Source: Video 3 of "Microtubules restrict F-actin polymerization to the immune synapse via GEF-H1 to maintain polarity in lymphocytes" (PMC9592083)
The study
The authors trap single mouse B lymphoma cells (line IIA1.6) against oil droplets in a microfluidic chip and film them from first contact, to time the events of immune synapse formation. The droplets carry a ligand for the B cell receptor (F(ab′)2 anti-mouse IgG, the "antigen") and mimic an antigen-presenting cell.

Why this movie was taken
It gives example cells, with no drug treatment mentioned, for six markers: diacylglycerol signalling (C1δ-GFP), F-actin (F-tractin-tdTomato), centrosome (SiRTubulin), Golgi (Rab6-mCherry), lysosomes (LysoTracker) and nucleus (Hoechst). The clips seem to run one after another, probably in that order; the last is apparently the nucleus. Signal is dark on white; the blue outline is the droplet. Spinning disk confocal stacks (21 planes, 0.7 µm apart) were taken every 30 s; the interval shown is not stated. Each clip should open just before the cell arrives (arrival = 0). The printed clock, apparently min:s, ends at 30:00. Scale bar probably 5 µm, as in the matching figure.

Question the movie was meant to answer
How does each marker's distribution or position relative to the droplet change, if at all, over time after contact?

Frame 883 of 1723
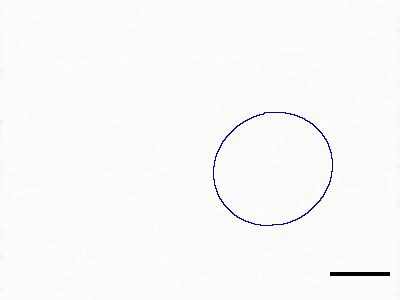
The system is a B lymphoma cell about to meet a droplet that stands in for an antigen-presenting cell. The droplet's F(ab′)2 anti-IgG should crosslink the cell's B cell receptors. In B cells generally, receptor engagement activates phospholipase Cγ2, which makes diacylglycerol at the contact, and actin is remodelled there. The centrosome then tends to move toward the synapse, bringing the microtubule-associated Golgi and lysosomes with it. Lysosomes delivered there can secrete proteases and acid that help free antigen from the presenting surface, and the antigen is then internalised and processed for display to T cells. The nucleus, the bulkiest organelle, may have to shift or turn to make room. The experiment times these steps from first touch, one marker per clip.

Here no synapse exists yet: the antigen-bearing droplet, about 10 µm across if the bar is 5 µm, stands alone, and no labelled structure lies beside it. The cell has therefore probably not arrived, which makes this the pre-contact baseline. From its place in the movie, this clip is probably the Golgi one (Rab6-mCherry), but an empty field cannot confirm that. The thing to watch is where the labelled organelle sits when the cell lands, and whether it then moves toward the contact.

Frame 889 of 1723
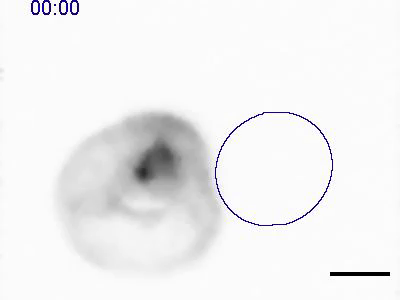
The B cell has just landed on the antigen droplet, almost certainly carried in by flow, so the clock at 00:00 marks the start of receptor engagement. Its flank is against the droplet edge and appears slightly hollowed there. The label gathers in one compact, lobed mass over a weaker signal through the cytoplasm. This fits Rab6, which cycles between Golgi membranes and a soluble cytosolic pool, and supports the Golgi reading, though shape alone does not prove it.

The Golgi lies near the middle of the cell, slightly toward the droplet, with its near edge roughly 3 µm from the contact. That position is probably chance, set by how the cell landed, because signalling has had no time to move an organelle. A large label-poor region lies beside the droplet-facing axis, away from the Golgi, and is probably the nucleus. Polarisation would show as the Golgi closing that gap, probably following the centrosome, which is not labelled here.

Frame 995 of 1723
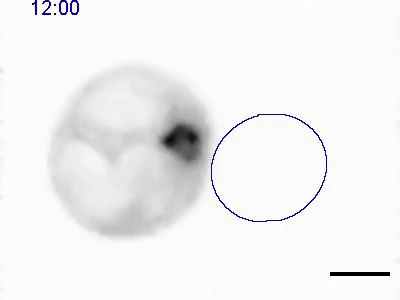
The B cell is polarising its Golgi toward the antigen: by 12:00 the Rab6-positive mass lies just beneath the droplet-facing membrane, its gap to the droplet cut from about 3 µm at landing to about 1.2 µm. The approach is not a steady glide. As the hollowed cell rounded up by 1:30, the Golgi first fell back to 4-4.5 µm. Near 3:00 the whole cell slid or rolled about 2 µm along the droplet, which brought the Golgi no closer. The real approach came in two steps, to 2-3 µm by 6:00 and, after a pause, to about 1.5 µm between 8:30 and 9:00. The cell body stayed nearly the same distance from the droplet from 3:00 to 6:00, so the first step happened inside the cell. By 12:00 the Golgi is also more compact and intense, although a change in focus could contribute.

The Golgi is probably carried with the centrosome, pulled by dynein on microtubules reaching the synapse, but neither is labelled. Turning of the round cell's whole interior remains possible. The label-poor regions now flank a cytoplasmic cleft behind the Golgi, so the nucleus is probably lobed rather than the single side-lying body I suggested, and may have turned to let the Golgi forward.

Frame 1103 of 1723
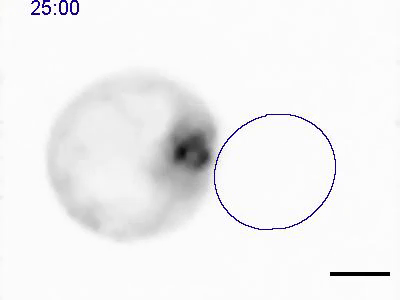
The B cell is now holding a polarised state rather than still building one. The Golgi finished its approach early, closing the remaining gap to roughly 0.5 µm by about 14:30, and it has stayed just under the droplet-facing membrane through 25:00. Such persistence argues against a chance drift and suggests that the organelle is anchored, probably through a centrosome docked at the synapse, though neither is labelled here.

Within that fixed position, the Golgi keeps changing shape, from a compact wedge to a looser, ring-like cluster with a paler centre. This could be ribbon membranes arranged around the centrosome, or just a different view of the stack.

The nucleus, read as the label-poor region, is still moving: its cleft tilts and its lobes change outline, until by 25:00 it appears as one broad body filling the rear. Rab6-positive cytoplasm is left mainly around the Golgi at the front. The nucleus has probably turned, so its cleft is no longer seen edge-on, without dislodging the Golgi.

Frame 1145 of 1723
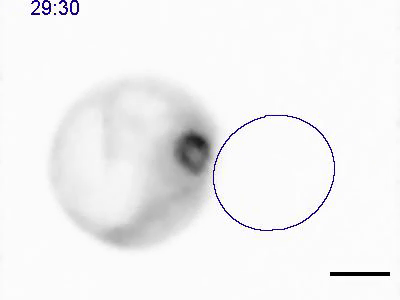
The B cell ends its half hour on the droplet still polarised, with the Golgi held about 0.5 µm from the antigen surface while the nucleus goes on turning or deforming behind it. The Golgi does not advance further, as expected if it has already docked.

Rab6 now outlines a clearer ring, roughly 3 µm across with a paler centre, most distinct at 29:00 and 29:30. Its return in several views strengthens the idea of Golgi membranes curved around a core, probably the unlabelled centrosome, although the changing view can also open or close the ring.

The nuclear cleft reappears by 27:30, running obliquely from the rear cortex toward the Golgi, then swings more parallel to the contact by 29:30. The single broad body at 25:00 was therefore a passing view of a lobed nucleus. As the label-poor region shifts, Rab6-positive cytoplasm thickens along one flank. The Golgi's anchorage thus seems largely independent of nuclear movement at this stage, probably because microtubules hold it at the synapse.

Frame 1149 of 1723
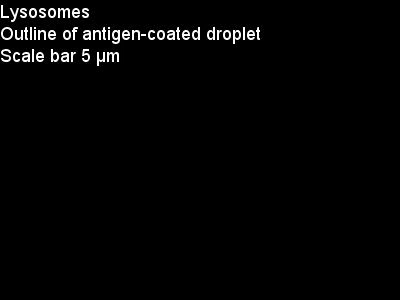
The B cell in the Golgi clip finishes as it was, with its Golgi held about 0.5 µm from the antigen at 30:00 and the Rab6 ring partly filled in. The docked state therefore lasts to the end of the recording. The new title card begins the lysosome clip and shows no cell yet. It fits the expected clip order, strengthening the Golgi reading, and confirms a 5 µm bar for this clip.

Lysosomes are many separate vesicles that move both ways on microtubules. Polarisation should therefore appear as a scattered population gathering toward the droplet, probably around a centrosome docked there, rather than one body advancing. LysoTracker accumulates in acidic compartments, so it reports acidity as well as position and may include late endosomes. A vesicle that fuses at the synapse and loses its acid could fade without having moved away. Timing can be compared with the Golgi only loosely, as this is presumably a different cell.

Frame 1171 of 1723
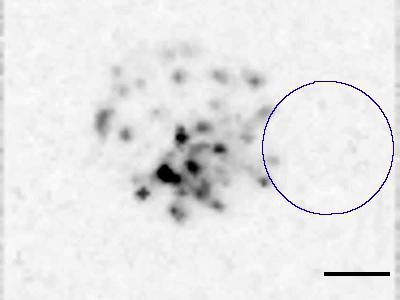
The B cell is now against, or almost against, the antigen droplet with its lysosomes still unpolarised. No clock is printed, so this is probably just before or at arrival. That makes it the baseline for later movement.

LysoTracker marks two populations. The most strongly labelled compartments crowd into a loose group beside the cell centre, the largest about 6 µm from the droplet edge and the nearest strong one about 3 µm away. Fainter vesicles are spread to the far cortex. Such a grouping is typical where dynein gathers lysosomes around the centrosome, which is unlabelled here. The sparsely labelled region beside the group, away from the droplet, is probably the nucleus, with weak puncta lying above, below or around it.

A few faint vesicles already lie at the droplet edge, but probably by chance, since signalling has hardly had time to recruit them. The test is whether the central group shifts toward the contact.

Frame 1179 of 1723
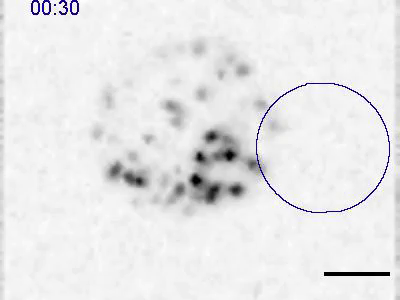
The B cell's lysosomes are rearranging within the first half minute of contact, but they have not yet polarised as a population. The clock, starting after the previous note, places that frame just before arrival. The strongly labelled central group now sits about 1-2 µm closer to the antigen, with several vesicles 2-4 µm from the droplet and a moderately labelled one almost at its edge. The cell's rear edge has hardly moved, so the shift is mostly internal.

At the same time, strongly labelled vesicles have appeared near the rear, about 9 µm from the droplet. This mixed movement fits vesicles travelling both ways on microtubules, and some could be entering or leaving the focal plane. The large bright compartment is no longer seen as one body, probably because clustered vesicles separated or moved out of view.

Directed recruitment this early is possible, but rolling or turning on landing explains the shift equally well. Only a lasting approach would separate them.

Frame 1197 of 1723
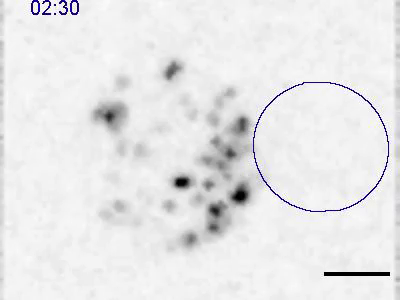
The B cell's lysosomes are keeping a bias toward the antigen but are not strengthening it, and they form a loose front-facing band instead of a tight cluster at the synapse. At 1:00 the strongest LysoTracker vesicles sat in a compact group 1-4 µm from the droplet. By 2:30 that group has opened into smaller vesicles spread along the front, the nearest 1-2 µm from the antigen, while a few strong ones lag 4-6 µm behind.

About 60% of the signal lay within 5 µm of the droplet at 0:30-1:00, and only 50-55% at 2:00-2:30, so there has been no net recruitment since the first half minute. The early bias may therefore owe as much to how the cell landed and rolled as to directed transport. The cell has also resettled, shifting sideways along the droplet. Polarisation is incomplete: a sizeable cluster remains at the rear cortex. At 1:00 and again at 2:00, vesicles lined the cortex around a label-poor interior, supporting a nucleus in the back of the cell that confines them to thin cytoplasm.

Vesicles touching the droplet edge at 1:00-1:30 are no longer there. They probably moved away or left focus; secretion cannot be inferred.

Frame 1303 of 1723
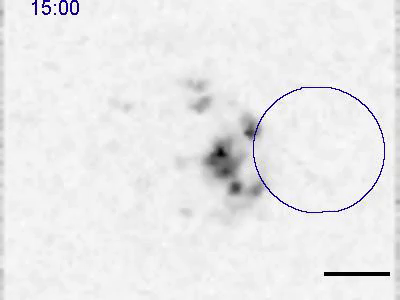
The B cell has now polarised its lysosomes: a scattered population has converged into a compact group behind the antigen contact. Most of this happened in a short burst. From 4:30 to 7:00 the mean distance of LysoTracker signal from the droplet fell from about 5 to 3.3 µm, as vesicles at the rear cortex thinned out mainly between 5:00 and 6:30. It then held nearly steady, with stragglers until about 10:30, before a smaller second step to 2.7 µm by 11:30. By 15:00 most signal had condensed into one cluster centred 2-3 µm from the antigen, with a few vesicles at the droplet edge. Rolling would move the pattern without shrinking it, so convergence from the rear and flanks favours directed transport, probably by dynein toward a centrosome near the synapse.

At 6:30 lysosomes briefly formed an arc around a paler core, possibly the pericentrosomal region. From 7:30, when the strongest compartment of all lay across the droplet edge, strong vesicles repeatedly reached or overlapped that edge, placing acidic compartments where they could secrete. Labelled vesicles are fewer and total signal has roughly halved since 2:30, but clustering, focus, bleaching or lost acidity could explain that, so secretion is not shown. The timing broadly resembles the Golgi's approach.

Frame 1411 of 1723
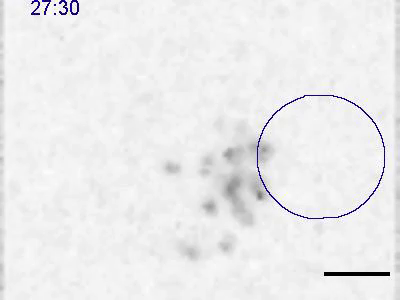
The B cell keeps its lysosomes polarised toward the antigen but does not lock them into a stable body: the tight cluster at 15:00 was a passing arrangement, not an endpoint. By 17:00 it had opened into separate vesicles within about 4 µm of the droplet. These regrouped around 21:00-23:00, mostly toward one flank of the contact, formed a curved strand at 25:30, and had loosened by 27:30, with a few vesicles 5-7 µm away. Lone vesicles also appeared 8-10 µm back at 21:30 and 23:30. Continued two-way transport around a centrosome held near the synapse would probably produce this, though cell turning could move the group sideways. Elongated shapes may be tubular lysosomes or unresolved chains of vesicles.

Individual acidic compartments keep appearing at the droplet edge, notably a strong one at 19:00. Those inside its outline probably lie in cytoplasm overlapping the droplet in projection.

LysoTracker is now plainly weak, but this is no new event: total signal has fallen at a fairly even rate since contact, roughly halving every 11-12 min. Such steady loss is what bleaching or dye loss would give. Secretion or deacidification could add to it, but nothing here requires them.

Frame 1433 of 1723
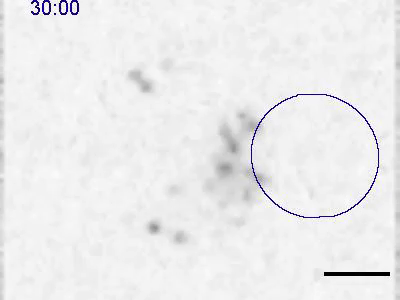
The B cell ends its half hour with its lysosomes still biased toward the antigen, but this is a dynamic polarisation with a few vesicles lying outside it. The main LysoTracker group stays within about 4 µm of the droplet while rearranging every 30 s, from a curved strand at 28:00 to a loose cluster, then a blurred patch, then separate pieces at 30:00. Acidic compartments recur at the droplet edge on both flanks of the contact, so material that could be secreted remains there, although no fusion can be seen.

A few labelled vesicles now appear 7-12 µm from the antigen, farther back than at 27:30, and carry up to about a sixth of the signal. They probably ride microtubules outward through the cytoplasm around the nucleus, but their positions change too much to track, and some may simply enter focus. They are no stronger than the front group, and both are less than half as strong as the best-labelled vesicles just after contact. Lysosomes have therefore dimmed throughout the cell, as general bleaching or dye loss predicts, and no loss of acidity special to the synapse is shown. Compared with the Golgi's single docked mass, the lysosomes behave as a population in exchange.

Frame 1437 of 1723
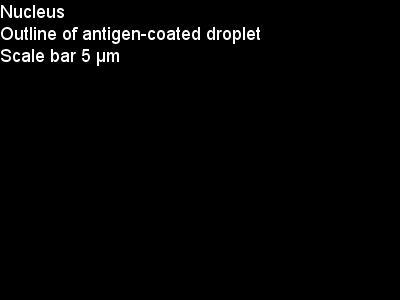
The lysosome cell shows no further change: its recording closes at 30:00 with most acidic compartments within about 4 µm of the antigen and a few scattered behind. The title card now opens the nucleus clip, with no cell in view yet, so nothing can be said about nuclear behaviour.

This clip can test directly what I inferred from label-poor regions, namely a lobed, cleft nucleus that sits toward the back and keeps turning. Hoechst binds DNA, so it reports the nucleus's outline and chromatin, not the envelope or the forces on it. In many cells the centrosome sits near a nuclear indentation. If that holds here, a nucleus linked to a polarising centrosome might rotate until its cleft faces the droplet, or be pushed rearward as organelles crowd the synapse. Rotation would change the cleft's direction while the nucleus's centre stays put; displacement would widen its gap to the antigen. Rolling of the whole cell could mimic rotation, and this is presumably another cell.

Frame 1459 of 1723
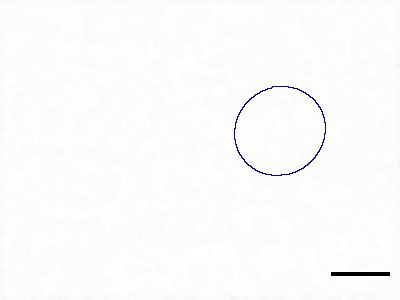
The B cell has not yet reached its antigen droplet, so the nucleus clip opens, like the Golgi clip, on a pre-contact baseline. Hoechst labels the DNA of any stained nucleus whether or not its receptors have been engaged. The lack of signal around the droplet therefore means that no stained cell is in this plane, not that a cell is present but inactive. No synapse exists and no nuclear response can be read yet.

The droplet is about 7.5-8 µm across, somewhat smaller than the one in the Golgi clip. In lymphocytes the nucleus fills most of the cell, so there is probably little room for it to move far rearward, and turning or reshaping may be the easier way to clear space for organelles at the synapse. The useful baseline will be the first frame after landing: where any indentation points, and how far the nucleus's centre and front edge lie from the antigen.

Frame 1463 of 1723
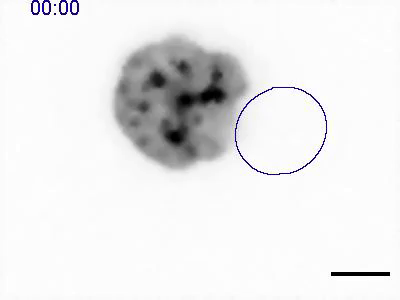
The B cell has just met its antigen droplet, so at 00:00 the nucleus shows its starting pose, before receptor signalling has had much time to act. It is about 11 µm across, with its centre roughly 5 µm from the antigen and its front within about 0.5 µm, leaving little cytoplasm between them for a centrosome, Golgi or lysosomes in this view.

The Hoechst outline is lobed, supporting the earlier reading from label-poor regions. Two front lobes flank a paler, shallow indentation that already faces the droplet, and a smaller notch marks one flank. That orientation is probably chance, although contact could have moulded the front slightly. A centrosome may sit in the indentation, but it is unlabelled here.

The strongest Hoechst spots are probably chromocentres, clusters of AT-rich pericentromeric DNA typical of mouse nuclei. Their pattern offers internal landmarks: moving together around the centre would indicate rotation, whereas a changing outline with little movement of the spots would indicate reshaping.

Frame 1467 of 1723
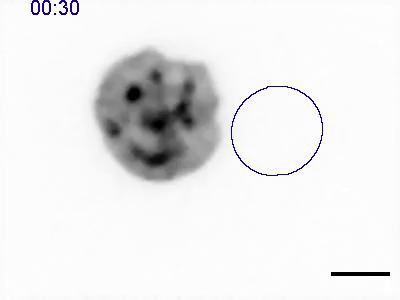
The B cell's nucleus draws back from the antigen and rounds up at its front during the first half minute, without clear rotation. Its centre goes from about 5 to 6.5 µm from the droplet edge, and the front gap widens from under 0.5 to about 1 µm. Several likely chromocentres keep nearly the same arrangement around the centre, so displacement explains more than turning. The front lobe flattens and the broad indentation facing the droplet shrinks to a small notch, while other chromocentres shift or sharpen, as expected from some reshaping and a changing optical section.

The nucleus also becomes better centred on the droplet axis, which suggests the whole cell is settling after flow pushed it into place. The earlier front hollow was therefore probably partly moulded by landing. Active clearing of space for the centrosome and other organelles is possible, but at this speed passive recoil is at least as likely, and the unlabelled cell edge leaves both open.

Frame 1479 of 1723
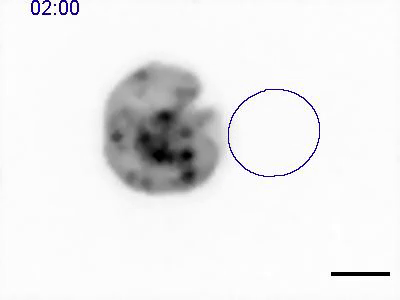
The B cell's nucleus is turning and reshaping, and a deep cleft now faces obliquely toward the antigen. At 1:00 the Hoechst-stained nucleus looks smaller and flatter, with its indentation on the flank. By 1:30 the indentation points about 35-40° off the droplet axis; by 2:00 it has opened to about 2-3 µm deep with little further turning.

The chromocentres do not circle the centre as a rigid set. Between 1:00 and 1:30 a paler lobe with faint spots appears on the far side of the cleft, which suggests an out-of-plane tilt, though focus could contribute. Their similar arrangement from 1:30 to 2:00 suggests mainly reshaping or a deeper view of the groove.

The front gap narrows again to about 0.5 µm, so the earlier retreat was transient, favouring settling over lasting displacement. A centrosome in the cleft, pulled toward the synapse, would probably turn the nucleus this way, but it is unlabelled and whole-cell rolling remains possible. The test is whether the cleft stays facing the droplet.

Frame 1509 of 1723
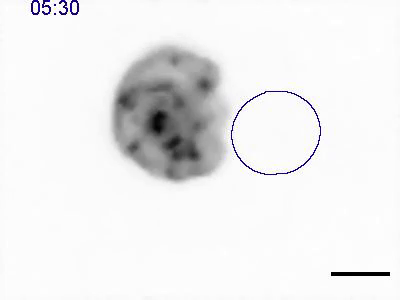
The B cell is now turning its nucleus so that the indentation faces the antigen. Chromocentres at the rear, in the far lobe and near the front shift the same way around the centre by roughly 20-25° from 2:00 to 5:30, most clearly after 3:00. The indentation turns with them, from about 35-40° off the droplet axis to about 10-15°. Unlike the shift before 2:00, this shared motion is the signature of rotation.

The nucleus does not retreat: its front remains about 0.5 µm from the antigen and its centre roughly 5 µm away, though it slides about 1 µm sideways. The narrow cleft becomes a broad, shallow hollow partly filled by faint chromatin, probably because a tilted lobe lies partly out of plane.

A slow turn toward the synapse would fit dynein pulling a centrosome seated in the indentation, with the nucleus coupled to it. The centrosome and cell edge are unlabelled, however, so rolling of the whole cell remains possible.

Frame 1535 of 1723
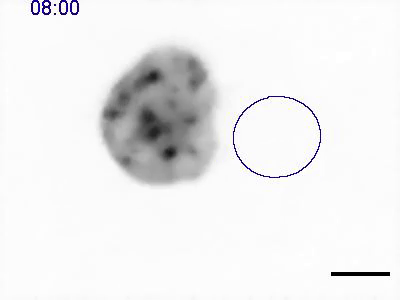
The B cell's nucleus is now drawing back from the antigen, and its turn toward the droplet has largely stalled. Between 5:30 and 6:30 its front gap widens from about 0.8 to 1.4 µm and then holds to 8:00. The rear edge retreats by about 1 µm too, so the nucleus has moved back rather than only flattened at the front. Unlike the brief withdrawal at 0:30, this one has lasted at least 1.5 min, too late to be landing recoil.

The front hollow deepens at 6:30-7:00, still oblique to the droplet axis, then becomes nearly flat by 8:00. Chromocentres mostly shift rearward together with little shared rotation. The central spot resolves into a pair that changes orientation, suggesting some tilt or a new optical section.

The opened space could admit a centrosome, Golgi and lysosomes, since the Golgi and lysosomes approached over roughly similar times in the other clips. Organelle crowding or actomyosin forces could push the nucleus back, but with the cell edge unlabelled, whole-cell movement remains possible.

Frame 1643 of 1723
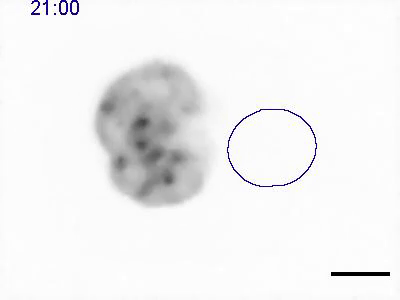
The B cell now makes its largest nuclear withdrawal and turns the indentation toward the synapse. Between 8:00 and 9:30 the front gap doubles from 1.5 to about 3 µm. The centre moves back by 0.8 µm but the rear edge by much less, while the nucleus narrows along the synapse axis from about 10 to 9.3 µm, so it is both shifting and flattening. The gap then stays between about 2 and 3.7 µm until 19:30, before relaxing to 1.5-2 µm by 20:30-21:00 as the nucleus deepens again.

The flat front at 8:00 was transient. A hollow facing the antigen opens by 8:30-9:30, is oblique at 10:30, shallow from 12:30 to 14:00, and deepens again from 14:30. It then stays roughly antigen-facing to 21:00. Beyond the lobes there is room for a Golgi ring like that in the earlier clip.

In-plane rotation alone does not explain this: rear chromocentres slide around the margin while a spot in the lower lobe barely moves, and the cleft briefly swings to the other side near 17:00. Tilting and reshaping probably contribute, and the new rear notch at 21:00 fits a bilobed nucleus seen from another angle.

A docked centrosome and its microtubules could hold the hollow forward, but they are unlabelled. Fainter Hoechst may be bleaching or focus.

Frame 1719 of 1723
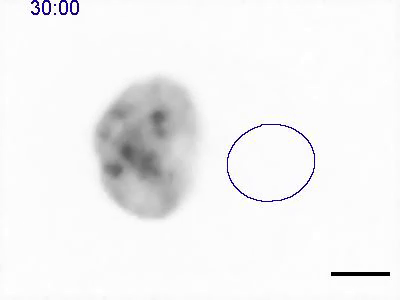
The B cell ends its half hour with its nucleus held back from the antigen and settled into a stable pose, although the sharp cleft does not persist in view. After relaxing forward at 21:00, the nucleus withdraws again: the front gap widens from about 1.7 to 3.5 µm by 23:00, with the nucleus narrowing by about 1 µm along the synapse axis, then stays near 2.5-3.4 µm. The hollow is at its widest at 22:00-23:00 and gives way within one 30 s step, by 23:30, to a nearly flat front.

The chromocentre pattern changes sharply in that same step while the front gap hardly moves. Such a sudden joint change suggests that the nucleus tilted, or that another section of it came into focus, rather than that the hollow filled gradually. The pattern then stays similar to 28:00, so turning has largely stopped. A pale, droplet-facing zone at 30:00 suggests that the indentation partly remains, covered by a lobe outside the focal plane.

I therefore cannot say whether docked microtubules keep the cleft open; the lasting setback is the firmer result. It leaves room for a Golgi and lysosomes at the synapse, probably kept by organelle crowding or cytoskeletal force, though neither is labelled here.

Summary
Antigen on the droplet crosslinks B cell receptors, and the six clips, presumably different cells, show a quick cortical response followed by slower organelle movement. Diacylglycerol at the contact rises from about 1.4 to 8 times the rest of the cell by 1:30, stays around 8-13 times until about 14:00, then falls to about 4-6 times from 18:00. F-actin fills the contact from 0:30 to about 6:30, then thins at the centre by about 10:00, leaving stronger signal at its margins. The centrosome starts about 6 µm from the antigen, reaches 3 µm by 5:00, pauses, and docks at about 2 µm by 12:00-13:00.

The Golgi's near edge starts 3 µm away, falls back to 4-4.5 µm as the cell rounds, approaches in steps at 3:30-6:00 and 8:30-9:00, and stays about 0.5-1 µm away from 14:30. Lysosomes converge mainly between 4:30 and 7:00, with a smaller step by 11:30, then keep regrouping, mostly within 4-5 µm. The nucleus turns its indentation toward the antigen between about 1:00 and 5:30. Its front then draws back from 0.8 to 1.4 µm by 6:30 and to about 3 µm by 9:30, relaxes near 21:00, and stays 2.5-3.5 µm away from 22:00.

The simplest common cause of the organelle movements is a centrosome docking at the synapse, with the nucleus yielding space.

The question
The movie answers yes for all six markers. Diacylglycerol is recruited early and declines (frames 28, 46, 121, 202). F-actin is recruited early and then clears centrally (313, 319, 364, 412). The centrosome moves to the contact and stays (601, 643, 706, 859), as does the Golgi (889, 943, 995, 1145). Lysosomes go from scattered to antigen-biased but remain mobile (1171, 1240, 1303, 1433). The nucleus turns and its front moves away (1463, 1509, 1535, 1643, 1719); its indentation does not stay visibly antigen-facing.

One cell per marker cannot give typical timing or the order between organelles, and turning of the whole cell is not fully excluded. The cause is not tested in this movie. In the companion nucleus movie, a DMSO-treated cell also turns its indentation to the droplet and then sets its nucleus back 3-4 µm, whereas the front of a nocodazole-treated one stays within about 0.7 µm throughout. That supports a microtubule requirement, from one cell each. In B cells, the centrosome is known to detach from the nucleus on activation (PMC4802043), so a rigid link between the two should not be assumed.

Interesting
1. The nucleus both retreats and narrows along the synapse axis. From 2:00-6:00 to the end, its depth falls from about 10 to 8.5-9 µm and its rear edge moves back by about 1 µm, so each accounts for roughly half of the new front gap. Confidence is moderate, because tilt or focus could mimic this. Test: measure three-dimensional nuclear shape with a membrane marker, with and without microtubule or myosin inhibitors.

2. The docked Golgi repeatedly forms a ring about 3 µm across, clearest at 29:00-29:30. Its centre lies about 2.2 µm from the antigen, close to the 1.6-2 µm of the docked centrosome in its own clip, so it may encircle the centrosome. Confidence is moderate for the ring, low for its centre. Test: co-image Rab6 and SiRTubulin in three dimensions.

3. Lysosomes stay biased but exchange. LysoTracker fades steadily from contact, in front and rear vesicles alike, which fits bleaching or dye loss and gives no sign of secretion. Confidence is fairly high for rearrangement, low for secretion. Test: track LAMP1 alongside LysoTracker, with a pH-sensitive fusion reporter and no-antigen controls.

